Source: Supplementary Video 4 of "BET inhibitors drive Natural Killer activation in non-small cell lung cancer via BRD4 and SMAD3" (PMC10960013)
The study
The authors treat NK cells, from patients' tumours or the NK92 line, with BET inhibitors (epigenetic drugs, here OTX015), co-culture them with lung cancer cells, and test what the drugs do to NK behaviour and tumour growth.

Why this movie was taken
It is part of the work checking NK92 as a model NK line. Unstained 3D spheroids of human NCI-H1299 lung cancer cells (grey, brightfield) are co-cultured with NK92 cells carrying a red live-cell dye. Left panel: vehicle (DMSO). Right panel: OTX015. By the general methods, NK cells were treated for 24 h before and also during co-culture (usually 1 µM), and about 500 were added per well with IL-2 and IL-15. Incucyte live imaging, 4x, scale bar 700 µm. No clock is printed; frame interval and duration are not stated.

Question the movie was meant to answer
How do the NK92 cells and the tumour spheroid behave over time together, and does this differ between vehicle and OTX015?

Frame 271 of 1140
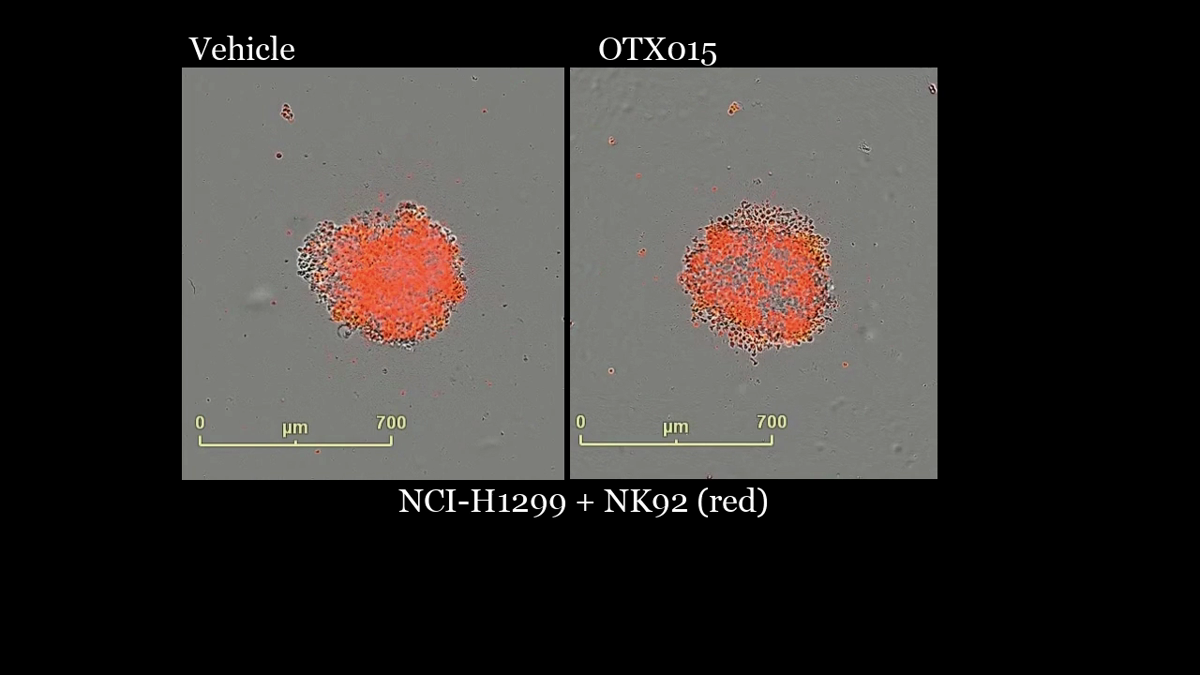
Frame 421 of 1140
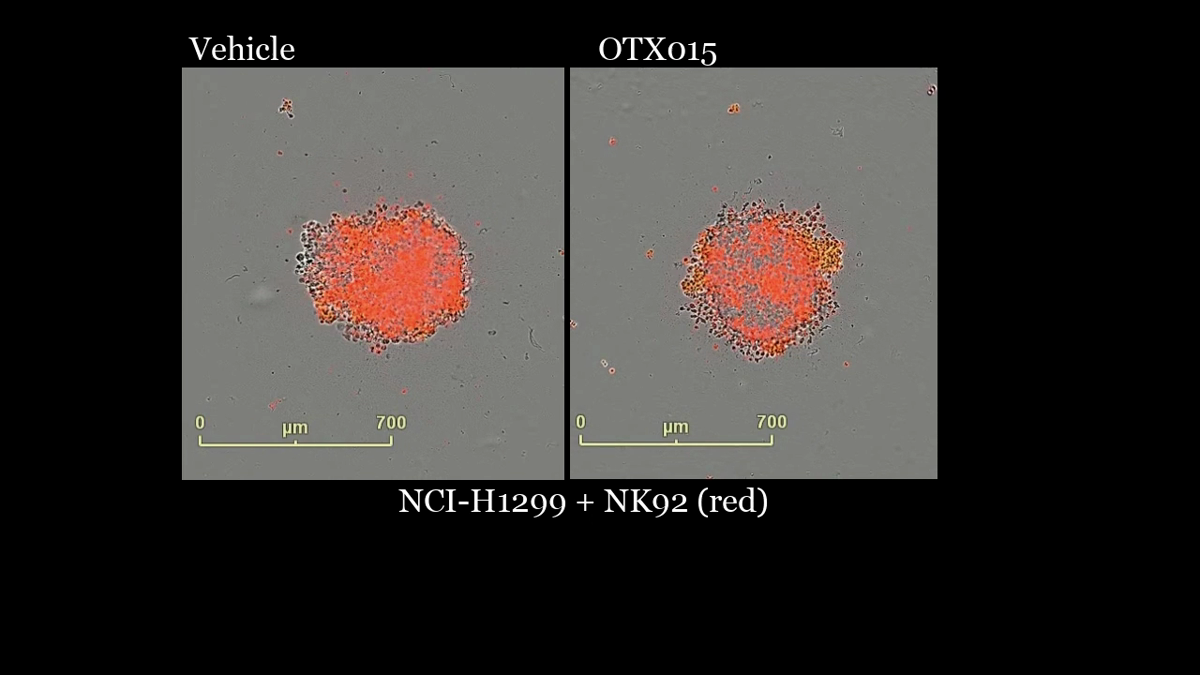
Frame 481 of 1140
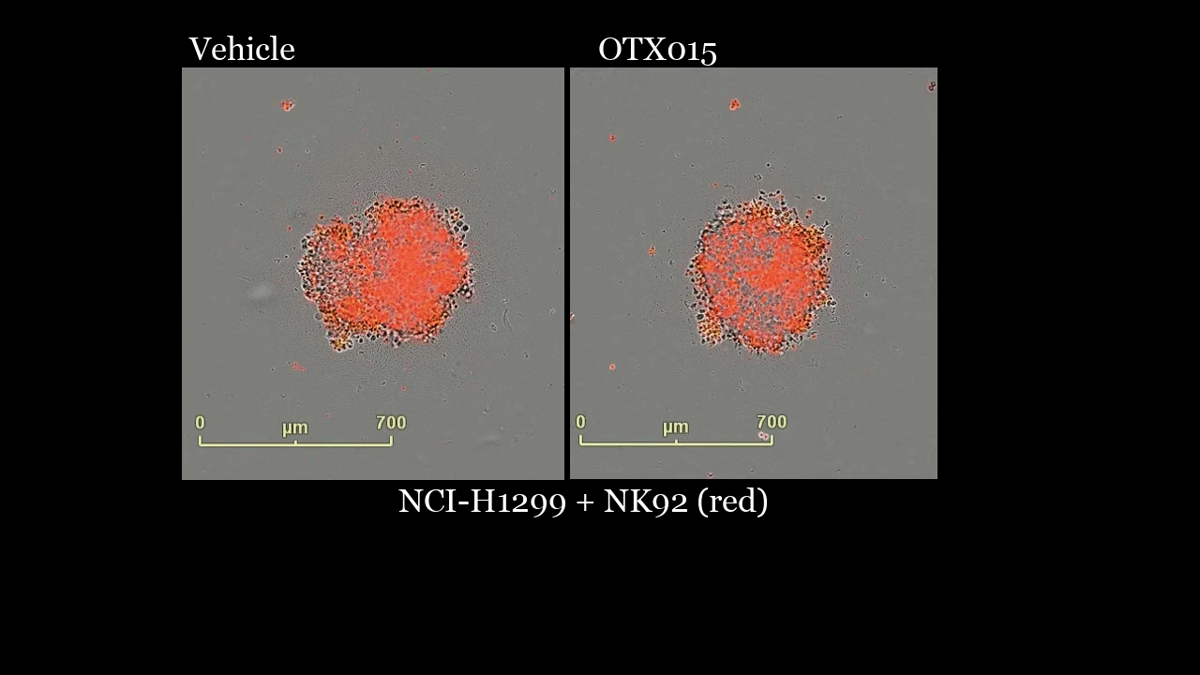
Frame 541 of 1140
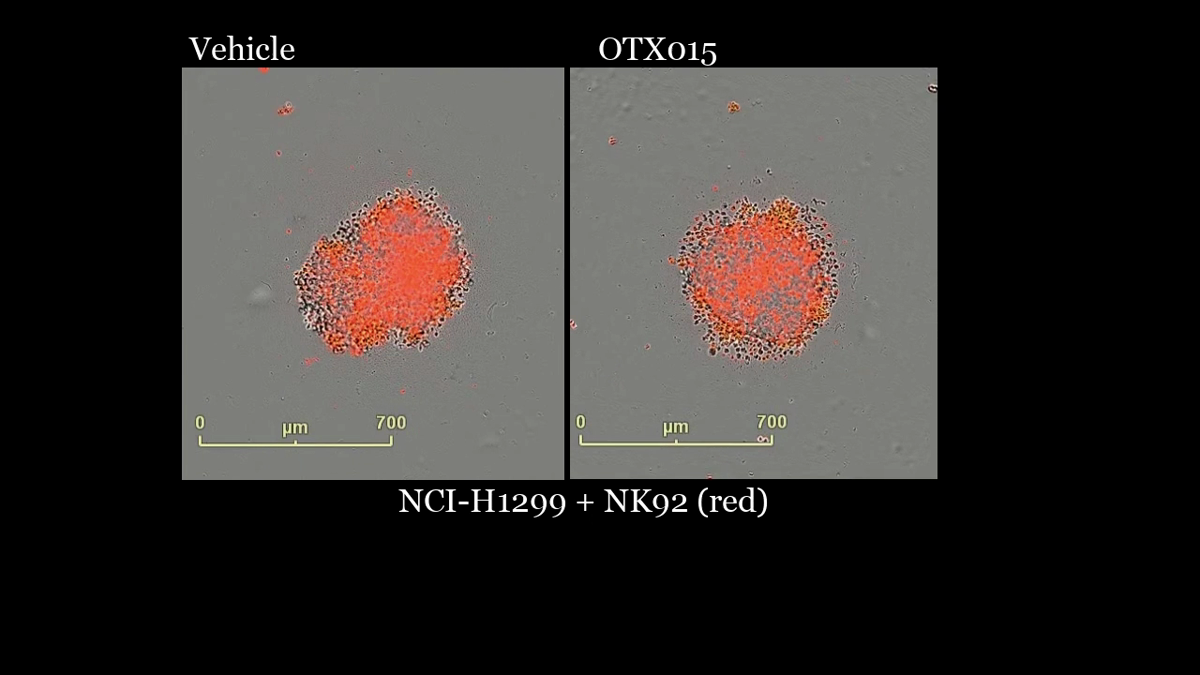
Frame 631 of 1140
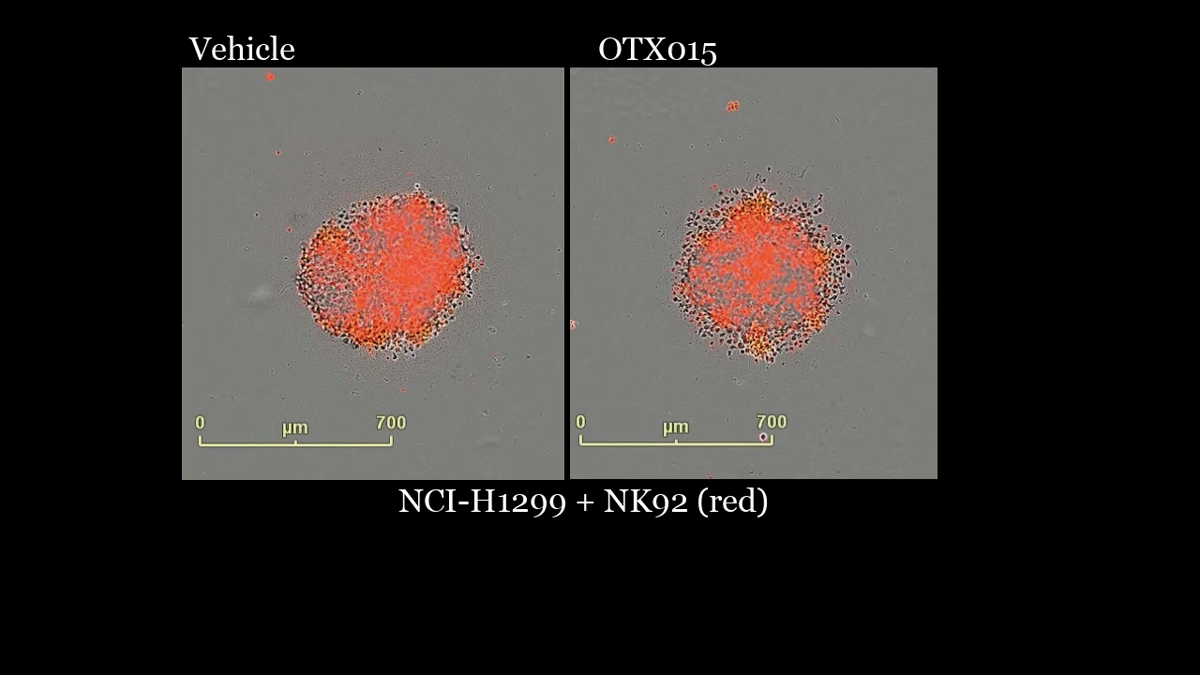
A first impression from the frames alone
Two-zone sorting: a compact dye-rich body inside a loose rim of weakly labelled round cells, earlier with OTX015. Seen: the treated rim appears by frame 271, fluctuates, and becomes a broad belt around a sharply bounded inner body. The vehicle develops a similar but narrower rim, pronounced from about frame 661. Many rim cells look like small separate round cells, broadly like the free NK cells of frame 1, and some carry dye. Inference: the rim could be dye-diluted NK daughters excluded from the packed tumour, or tumour cells losing cohesion. Sorting by differential adhesion is well established in mixed aggregates and would give a cohesive core with a weakly adhesive shell. OTX015 might advance this by lowering tumour adhesion, by changing NK growth, or by limiting NK entry, which would leave daughters outside. These give opposite readings of drug benefit.

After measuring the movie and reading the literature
Drug-treated tumour ball had a wider loose rim
In one well per condition, lung tumour balls mixed with killer cells ended at about the same overall size with or without the drug OTX015, but in the drug well more of that size was a loose belt of small round cells, possibly killer cells multiplying outside, around a smaller compact centre.

What cannot be tested comes first: there is one well per arm, no NK-free OTX015 spheroid, and no marker for the rim cells. The rim and its late difference are seen; cause and cell identity are inferred.

A loose belt of small round cells forms around both aggregates and is a larger share of the OTX015 one. The file holds 37 distinct images. Before frame 271 the rim share does not differ (0.21 vehicle, 0.20 OTX015; OTX015 larger in 2 of 6 images). From frame 271 it is larger with OTX015 in 28 of 28, averaging 0.44 against 0.30 over the last eight. These are serial images of one pair of wells. The early onset depends on the method: dark-cell counts favour OTX015 in only 8 of 13 images before frame 661, then in 14 of 15. Masks that cut off the rim leave little gap at the end, and another shows near-equal widths at some late frames.

The outlines stay similar (ratio 0.87-1.07) and end at 527 and 506 thousand square micrometres, but the compact body ends at 352 in vehicle and 265 with OTX015. The drug well has less compact tissue and more loose belt.

The belt is probably mostly NK92 daughters. The cells resemble those around the aggregate at the start, some are dyed, and dye-rich clumps sit among them; the medium holds IL-2 and IL-15. One isolated clump did not fade. Against this, vehicle carries an unlabelled loose cap from the first frame, so shed tumour cells remain a serious rival. Adhesion sorting was not tested, and dye remains across the body in projection.

The paper measures growth as brightfield spheroid area and plots NCI-H1299 with OTX015 and NK92 as nearly flat over 72 h. In this well the outline grows about 2.3-fold from frame 91 and the body about 1.5-fold. No clock is printed and one well cannot contradict a group mean; it shows only that the result depends on which edge is measured. OTX015 alone slows NCI-H1299 in Suppl. Fig. 7A but ends near vehicle in Suppl. Fig. 4D, so direct drug action is unresolved. Suppl. Fig. 4F shows an unremarked scatter in another line.

Peripheral accumulation and proliferation of NK cells is published in PMC4422268. What is left as new is small: belt and body measured separately under a BET inhibitor, in one pair of wells. Replicates, an NK-free drug control and CD56 typing would decide it.

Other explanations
1. Tumour cells shed by NK killing or by OTX015 (about 25% as main source). For: the early unlabelled cap; loose scatter round NCI-H23 at 12-16 h, wider with OTX015, with cytotoxicity dye in the aggregate (Suppl. Fig. 4F); tumour cells in the peripheral fraction of PMC4422268. Against: small size, steady expansion, some dye.
2. Sorting by adhesion, the first reader's idea (about 5% as main cause). For: core and shell. Against: red signal stays in the projected body to the end; a growing belt needs no sorting. A flat projection cannot exclude partial sorting.
3. OTX015 limits NK entry (about 5% alone). For: less red area late with OTX015 (13,640 and 21,110 px) and less red in the body at depth. Against: saturated overlay; the paper plots more red inside NCI-H1299 spheroids with OTX015 to 14 h.
4. Artefact of repeats, debris, focus or bleaching (about 5% for the late rim). Repeats removed, contours checked, one clump did not fade. Focus cannot be tested.
Separately, whatever the rim is, the difference between arms may be ordinary well-to-well variation: starting shapes and NK numbers near the aggregate differ, and n is 1 per arm.

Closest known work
Nearest: PMC4422268 (opened): primary NK cells accumulate and proliferate at the periphery of cervical carcinoma spheroids, mostly in proliferation cones with few infiltrating; the peripheral fraction also holds tumour cells. Same: peripheral NK-like belt round a compact body. Left as new: one pair of wells with NK92, NCI-H1299 and a BET inhibitor, with belt and body measured separately in time.
PMC6417026 (opened): immune cells in and out of HT29 spheroids; smaller spheroids; no rim time course in the passages read.
PMC7953504 (opened): JQ1 changed neither primary NK death nor Ki-67; no spheroid.
PMC12520373 (opened): imaging of NK killing; the passage retrieved does not address a rim.
PMC7788919 (not opened, abstract opening): adhesion sorting in ES cell aggregates.

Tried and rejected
A check masks took vehicle debris as aggregate; a check cut off the outer rim and left little gap at the end; a check undershot it and was noisy. Dark-cell counts had a good outline, but the body mask swallowed rim clumps. The final version joins that outline to a dark-cell density map; it was chosen by contour fit after the others, so its early difference deserves less trust than the late one. Red area as NK number was rejected (saturated overlay). The vehicle clump left its window, so the dye control is one clump in one arm. Sorting was not adopted: no clean separation and no test.

